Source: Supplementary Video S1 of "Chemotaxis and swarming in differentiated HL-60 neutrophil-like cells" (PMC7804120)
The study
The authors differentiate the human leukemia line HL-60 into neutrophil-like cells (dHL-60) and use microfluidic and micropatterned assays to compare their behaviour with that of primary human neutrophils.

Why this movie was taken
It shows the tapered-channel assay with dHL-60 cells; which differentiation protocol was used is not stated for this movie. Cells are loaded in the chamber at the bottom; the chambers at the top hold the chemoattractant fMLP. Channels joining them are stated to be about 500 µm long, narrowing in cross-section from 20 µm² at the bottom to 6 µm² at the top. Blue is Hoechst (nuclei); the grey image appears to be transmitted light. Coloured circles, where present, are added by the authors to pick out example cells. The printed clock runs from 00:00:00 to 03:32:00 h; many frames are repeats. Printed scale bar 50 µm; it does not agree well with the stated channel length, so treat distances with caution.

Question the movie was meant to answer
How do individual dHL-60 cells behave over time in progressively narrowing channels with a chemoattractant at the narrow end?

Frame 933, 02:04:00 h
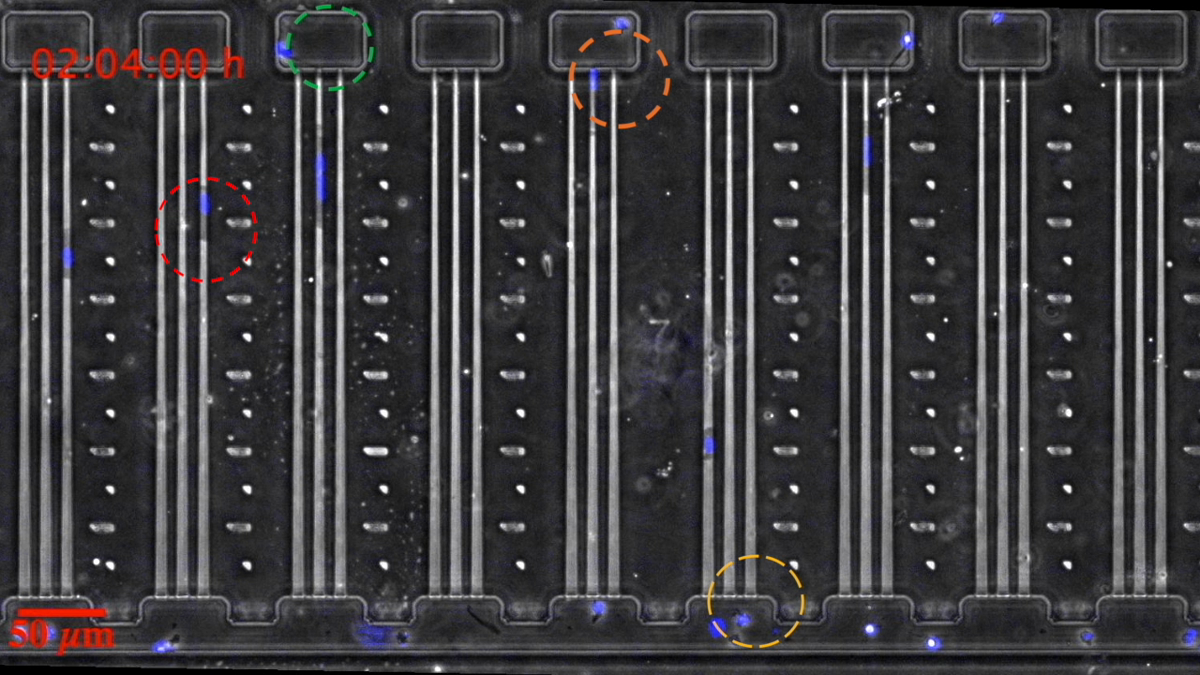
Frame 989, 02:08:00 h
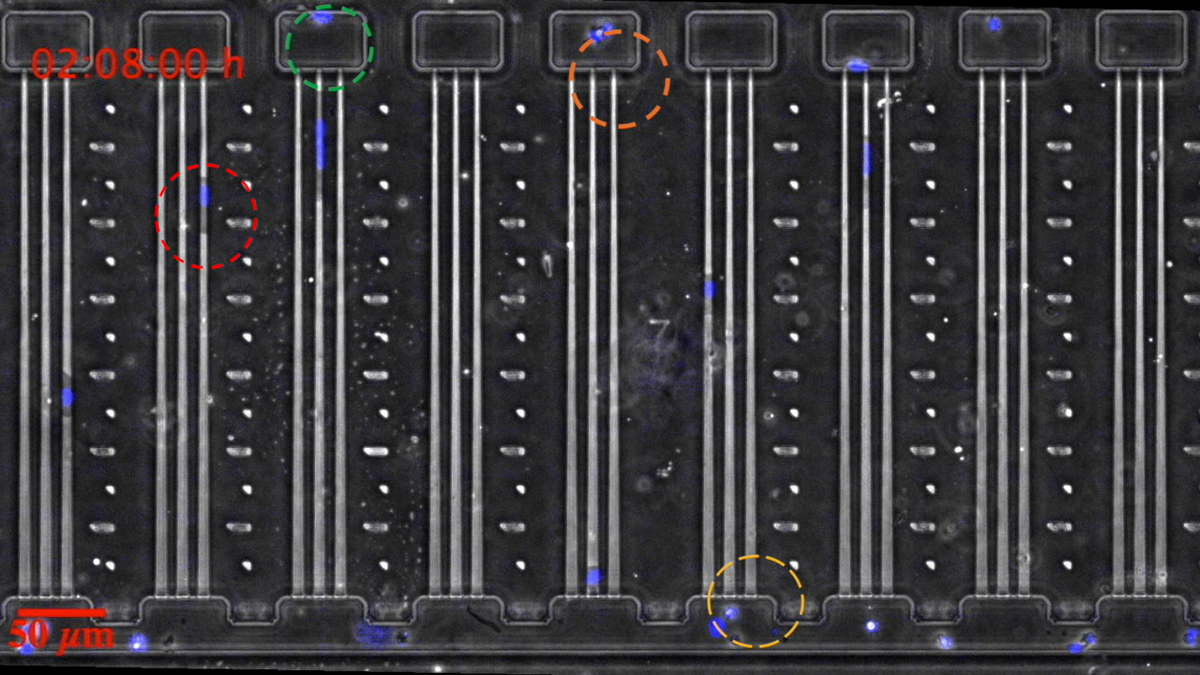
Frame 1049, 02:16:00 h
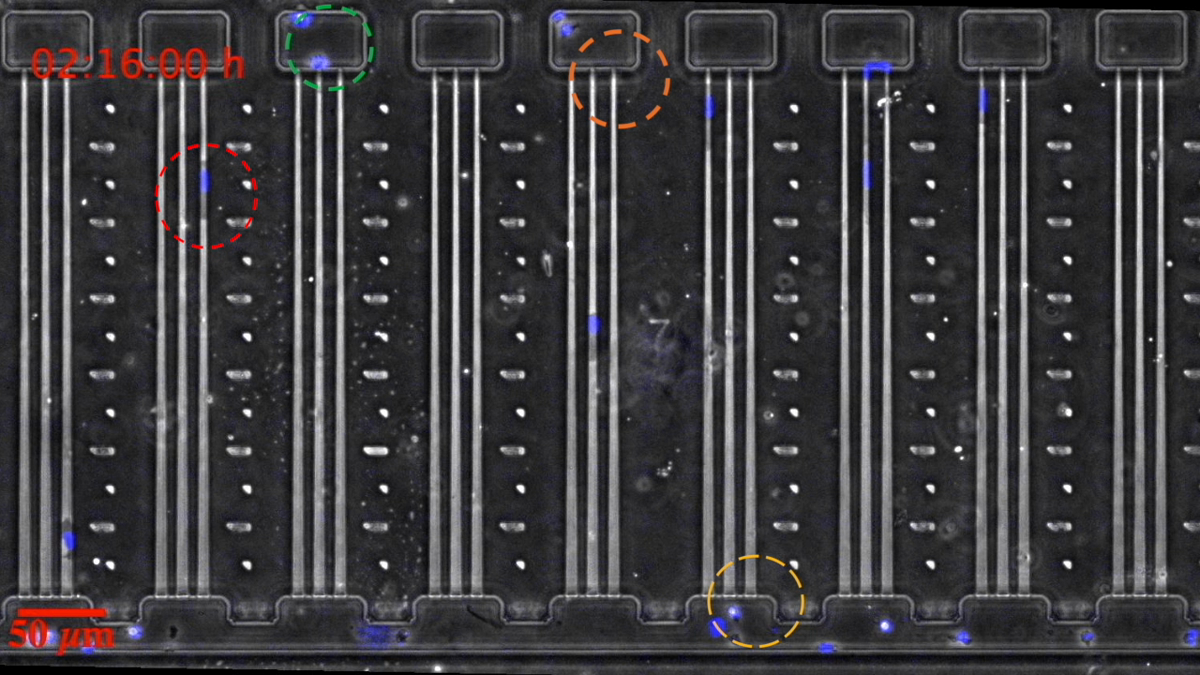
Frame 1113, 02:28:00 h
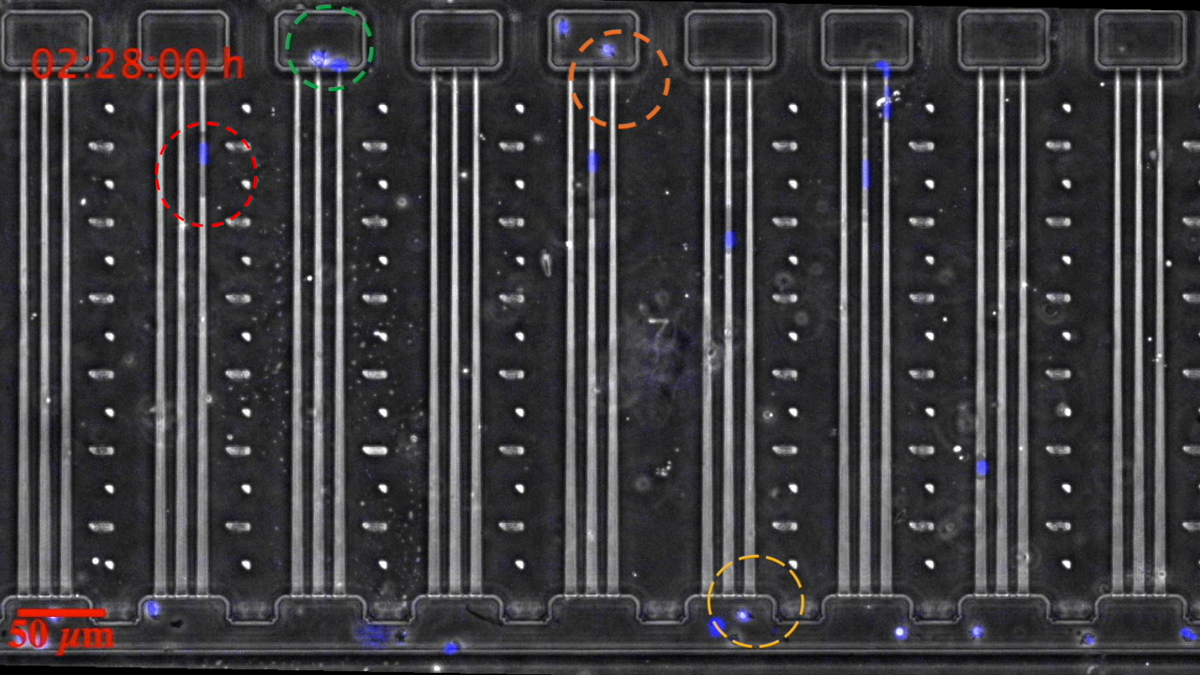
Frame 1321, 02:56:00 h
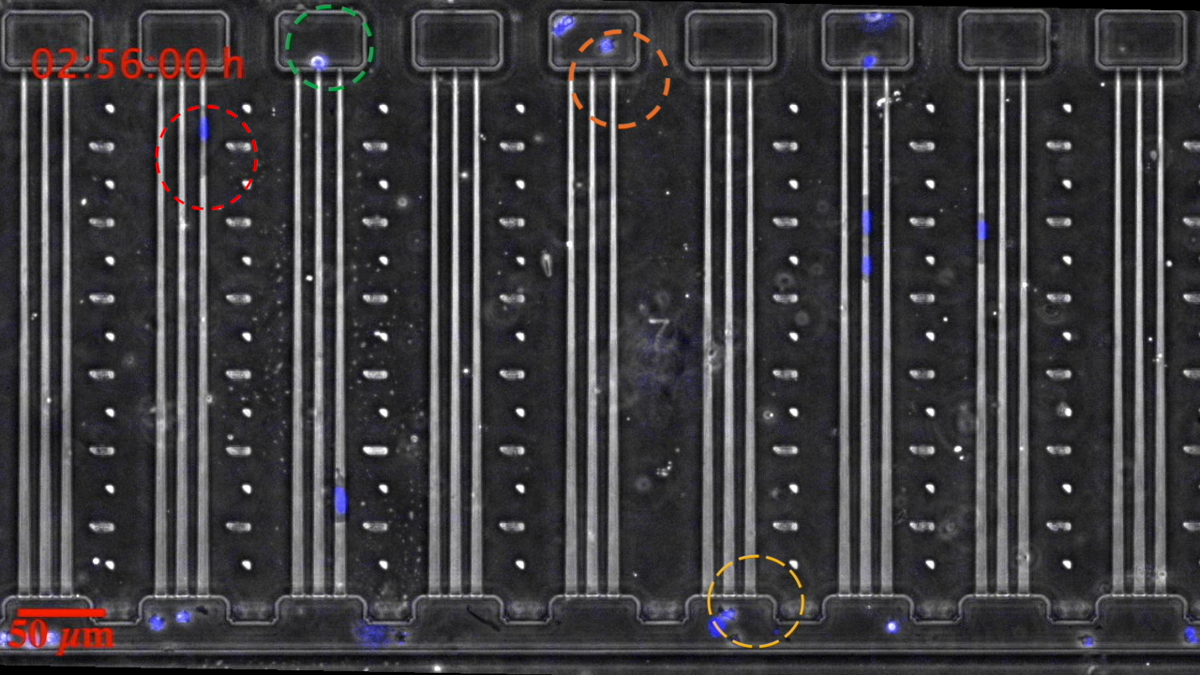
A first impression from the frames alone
One cell's nuclear signal seems to split between a channel and the chamber, then become one again. Seen: a single climber carrying about twice the usual Hoechst signal entered this chamber earlier, by 104 min. At 02:28 its nucleus is stretched at the exits. At 02:32 and 02:40 one nuclear body is inside the right channel while another is across the chamber, with a thin dark process pointing back toward the exit at 02:40. By 02:44 the channel body is gone and only one chamber nucleus remains. Cell counts support one cell: at 03:24 and 03:32 I count four cells in the chamber and upper channels, which equals this resident, the late entrant and the two tandem climbers. Inference: a binucleate or deeply lobed cell was pulled apart by two competing fronts, linked by a thin tether, and recoiled instead of dividing. Traction-driven near-fission that reverses would be unusual. The link inside the channel is not visible, so an uncounted second cell remains possible.

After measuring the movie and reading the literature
Double-nucleus cell stretches far apart, then rejoins
In one event, a migrating neutrophil-like cell with twice the usual nuclear stain had half of that stain down a narrow channel and half in the chamber above, apparently joined by a thin strand, and within about 16 minutes it seemed to be a single body again.

Membrane continuity and unsaturated DNA signal, the two tests that would settle this, cannot be run on this file. What follows is one event in one of three double-signal cells.

In this assay dHL-60 cells climb narrow channels into closed fMLP chambers. One climber in the seventh group measured 455-522 units of nuclear signal against 206-318 for its neighbour. In-channel detections fall into two classes with none at 350-400, and three climbers are in the upper class.

After about 45 min alone in the chamber, the cell straddled the channel exits. At 02:28 its signal lay in two parts, 262 in the chamber and 244 in the right channel, each about one ordinary nucleus. From 02:32 to 02:40 one part sat up to about 85 px below the exit while the other moved along the left wall to the top. At 02:44 the channel was empty and one chamber body remained.

Were the parts linked? A thin dark line runs from the chamber nucleus at 02:36 and 02:40, at different angles, and both fits lead to the right exit. In the channel, the stretch between exit and nucleus dims to 0.96 and 0.94 of empty at 02:32 and 02:36. Relative to the channel beyond the nucleus, 0 of 777 clean images from channels across the field dim as much. No Hoechst signal was detected in the gap. This fits a cytoplasmic strand, with nuclei 115-137 um apart by channel length or 70-83 um by the printed bar. The line alone is weak evidence, since the same cell had such a process at 02:04, and at 02:32 the upper part of the strand is not resolved.

A group-3 cell supports the binucleate reading: two bodies of 266 and 251 within one continuous cell, then one block of 542. It had no thin strand.

Several results do not help. Chamber brightness cannot separate half from whole, so rejoining is inferred from the empty channel and from four, not five, bodies at the end. None of those four looks doubled at 03:24, which keeps alive the main rival, a pair of attached cells. One continuous climbing body argues against it. I put one cell at about 70%. Traction as cause and recoil as return are untested.

The source paper does not report this in the text read or Figures 1-4. HL-60 fronts are known to compete and resolve without tearing (PMC10150694), and perturbed dendritic cells can rupture (PMC7265309). What remains new is a return after such stretching with nuclear material at both ends.

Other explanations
1. Two adherent cells, or sisters joined by a leftover division bridge, climbing as a pair (about 20%). For: equal halves, a strand, another cell touching at the channel mouth at 01:24, and no doubled body at 03:24. Against: one continuous climbing body, while the tandem cells have separate nuclei and bodies; four final bodies, not five. Overlap in the 75 um deep chamber could hide one.

2. An unlinked second cell (about 4%). Against: no entry seen although crossing a channel takes several images; the line and the channel dimming lie between the two bodies.

3. One large lobed nucleus stretched apart (about 5%, apart from two nuclei). Against: no blue thread, though a thin one could be below detection.

4. Artefact: blending, drift or display scaling (about 1%). Against: discrete images, shifts of about 1 px, control channels unaffected.

An ordinary trailing tail accounts for the line taken alone: the same cell had a dark process and an arm without a nucleus in the right channel at 02:04.

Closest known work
Nearest, opened in part: PMC10150694. HL-60 neutrophil-like cells at channel bifurcations form competing fronts; stretching weakens each, one retracts, and cells resolve this 'without tearing themselves apart'; the nucleus is in most events behind the obstacle apex. Same: cell type, competing fronts, retraction. Left as new: nuclear material at both ends of the cell, a long thin strand, and return, in one event.

PMC7265309 (opened in part): dendritic cells without microtubules or Lfc advance through several channels and rupture into motile pieces. Differs: perturbed cells, irreversible, pieces called cytoplasts.

PMC12824319 (opened in part): cites traction-dependent cytokinesis in Dictyostelium and multinucleate giants when it fails. Differs: amoeba, division.

PMC11090133 (not opened, listing): cytokinetic regression gives binucleate hepatocytes. Differs: after mitosis.

Searches 24-31, 36 and 37 listed no leukocyte with two nuclei drawn apart and rejoined; coverage is open papers by title and abstract only.

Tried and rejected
Conservation of nuclear signal in the chamber: tried with two measures, inconclusive because of focus, refractile rounding and clipping. Chromatin thread: not detected. Missed entrant: all distinct images of the three channels checked, none found. Dark line as proof by itself: rejected because of a similar process at 02:04. General channel dimming: rejected by the empty left channel, the space around other cells, and 777 clean channel images. Group 3 as a full repeat: rejected, no thin strand, one continuous body; the cell left behind in that chamber measured only 168-316, so its own doubling cannot be followed. Keyword search of the paper failed even for words it contains and was ignored. Other movies: no channels.

